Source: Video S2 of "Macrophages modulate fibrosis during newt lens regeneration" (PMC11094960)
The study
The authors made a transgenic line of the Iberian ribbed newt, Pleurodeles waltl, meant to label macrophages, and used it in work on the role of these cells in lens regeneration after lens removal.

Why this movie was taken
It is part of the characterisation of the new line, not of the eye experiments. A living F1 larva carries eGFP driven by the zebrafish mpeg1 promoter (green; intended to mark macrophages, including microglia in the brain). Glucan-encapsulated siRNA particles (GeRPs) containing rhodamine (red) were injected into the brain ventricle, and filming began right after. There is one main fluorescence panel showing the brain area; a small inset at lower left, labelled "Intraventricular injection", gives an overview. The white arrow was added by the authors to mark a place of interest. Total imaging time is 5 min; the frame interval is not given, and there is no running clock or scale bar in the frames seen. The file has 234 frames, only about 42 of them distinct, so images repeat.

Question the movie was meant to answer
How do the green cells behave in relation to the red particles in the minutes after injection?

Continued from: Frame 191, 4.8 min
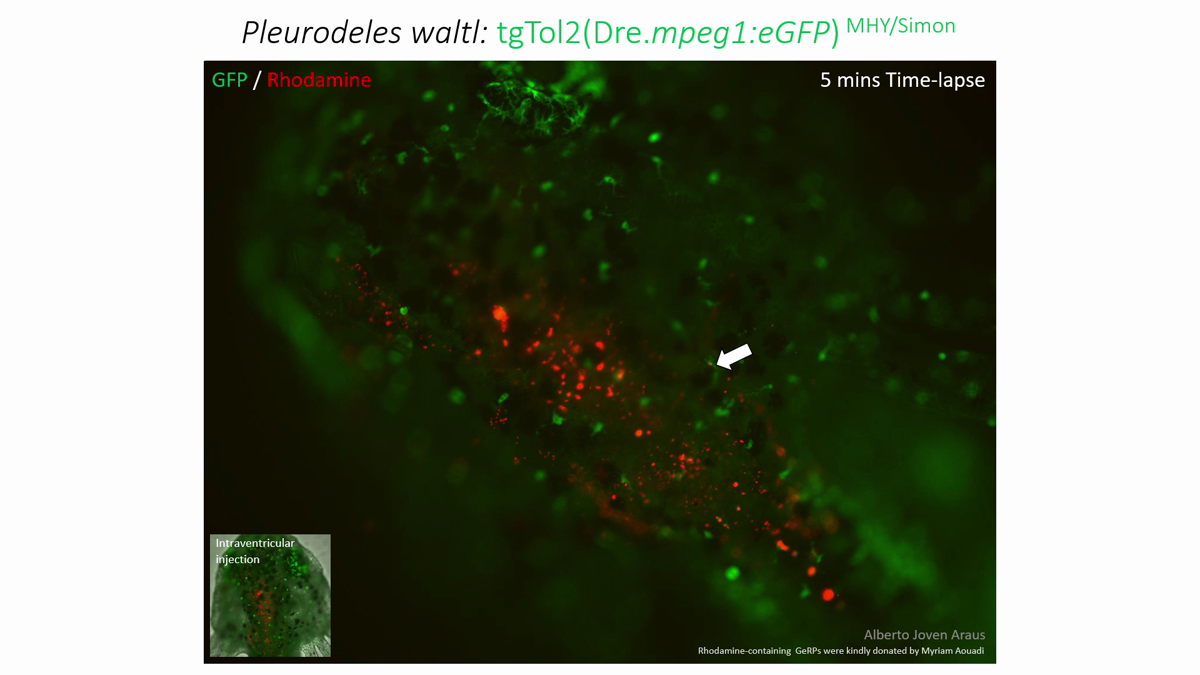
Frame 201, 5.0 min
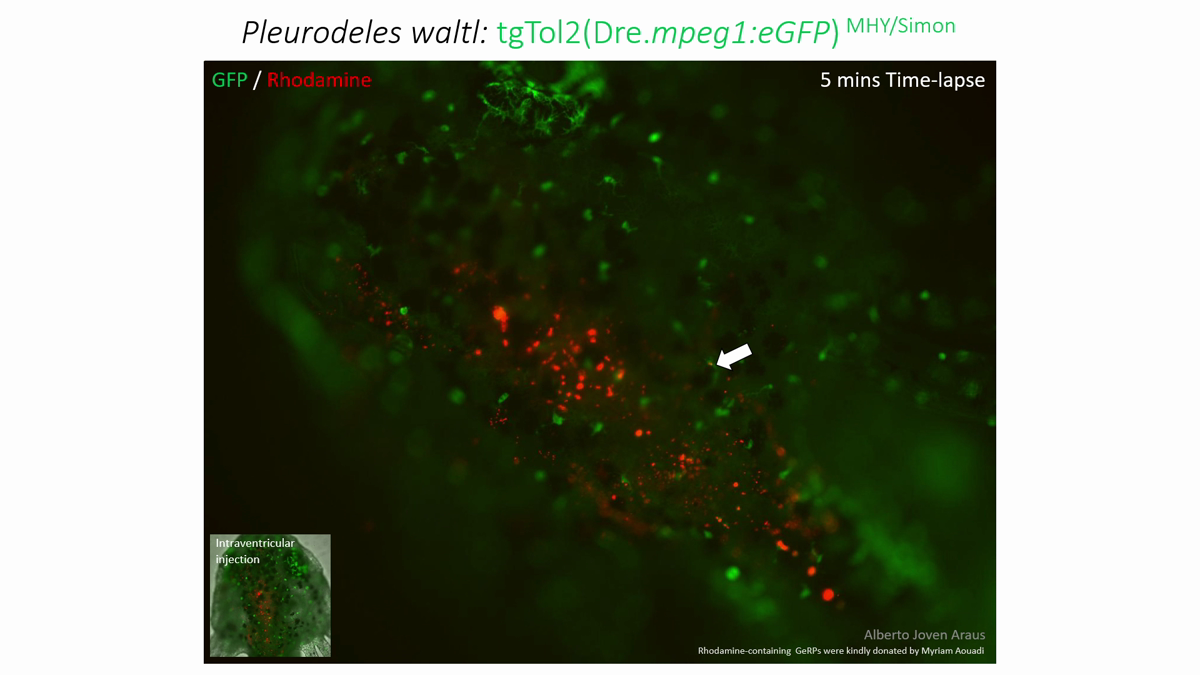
The macrophages finish the recording still in place, while part of the particle load makes one more local shift. In the last seconds, the bright punctum at one edge of the central band is replaced by a pair of puncta farther out along the same path, with a smaller one left near its old place, while the large clump with its tail, the fine puncta further along and the GFP-positive cells stay put. Such a quick, patchy shift fits loose particles moved by ventricular fluid better than cell-driven transport.

The GFP-positive body in the band keeps its rhodamine overlap while particles nearby move, which again favours attachment or uptake without proving it. At the arrow, the bright mixed spot stays at its new place in the short fine branch, with the brightest GFP still beside it, so the recent shift was not a passing flicker. A particle held by or inside the process is the best reading. Over five minutes, then, the movie supports close association and probable handling of a particle by one process, but shows no gathering of cell bodies and no completed engulfment, which might need longer or finer imaging to catch.

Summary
Brain macrophages normally survey with fine processes and engulf foreign particles, as known from other vertebrates. Here the mpeg1:eGFP cells, intended to be macrophages including microglia, meet rhodamine GeRPs in and around the ventricle. At 0.0 min, many compact or short-branched cells already lie among or beside the particle band, some overlapping rhodamine, and a highly branched group lies away from it. Over 5 min most cell bodies stay in place, but fine processes change. The particles change more. From 0.5 min the large clump's loose material reshapes around a fairly fixed core that overlaps a GFP-positive body, forming a fan-shaped smear by about 1.7–2.0 min that is gone by 2.5 min, then a short tail by 3.5 min. A bright punctum passes a GFP-positive body between 0.5 and 1.2 min and is not kept. Central puncta rearrange by 3.2 min, most strongly at 4.0 min, and at the band's edge near 5.0 min, while fine puncta further along mostly stay put. Ventricular fluid probably moves the loose particles, with focus changes contributing. At the arrow, a thin process bears a mixed GFP and rhodamine spot from the start. The fine branch beyond it shortens to less than half by 3.2 min, and the spot shifts about two punctum widths along the process at 4.2–4.5 min and stays there.

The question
The movie answers this partly. GFP-positive cells lie close to particles from 0.0 min, and cell bodies do not converge on the load by 5.0 min. At the arrow, the mixed spot keeps its place until 4.0 min, then brightens and moves together with GFP while neighbouring particles stay fixed; this supports a particle held or handled by the process. A second small mixed spot, among the fine puncta, creeps nearly three punctum widths between 0.0 and 3.2 min, GFP and rhodamine together, and then stops. One GFP-positive body in the band keeps its rhodamine overlap throughout; uptake, adhesion or overlap at different depths could explain it. No particle is seen travelling into an identifiable cell body. Slow recruitment could be missed, because the recording is short, widefield and has only about 20 time points, roughly 15 s apart. Rapid mass migration is therefore unsupported, contact and local handling are likely, and engulfment remains unproven.

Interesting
1. Particle mobility differs by region: central material rearranges while puncta further along mostly stay fixed. This could map fluid flow, or show where particles adhere to ependyma or are held by phagocytes. In Xenopus tadpoles, beads free in ventricular fluid move tens to hundreds of micrometres per second (PMC3848805), so particles followed from image to image here are probably slowed at the wall or tethered, unless flow is weak. I am fairly sure of the difference, unsure of its cause. Inert beads without glucan, fast optical sectioning and a ciliary or cardiac block would separate these.

2. Two mixed GFP and rhodamine spots move while single-label neighbours do not. They could be particles carried by phagocyte processes or small cells, or particles sliding along them. The movement is clear, the carrying moderately likely. Confocal stacks with a membrane marker and a lysosomal dye, filmed from before injection, would test this and would also show whether the stationary GFP-positive body in the band has taken up its particle.

3. The highly branched cells differ from the compact cells near the band. They may be a separate population, such as skin macrophages or Langerhans-like cells, as zebrafish mpeg1-positive skin cells include branched, putative Langerhans cells (PMC7237208), or a different activation state; off-target promoter activity is also possible. The shape difference is clear, the identity a guess. Depth imaging, macrophage and epidermal markers, and uninjected controls would help.

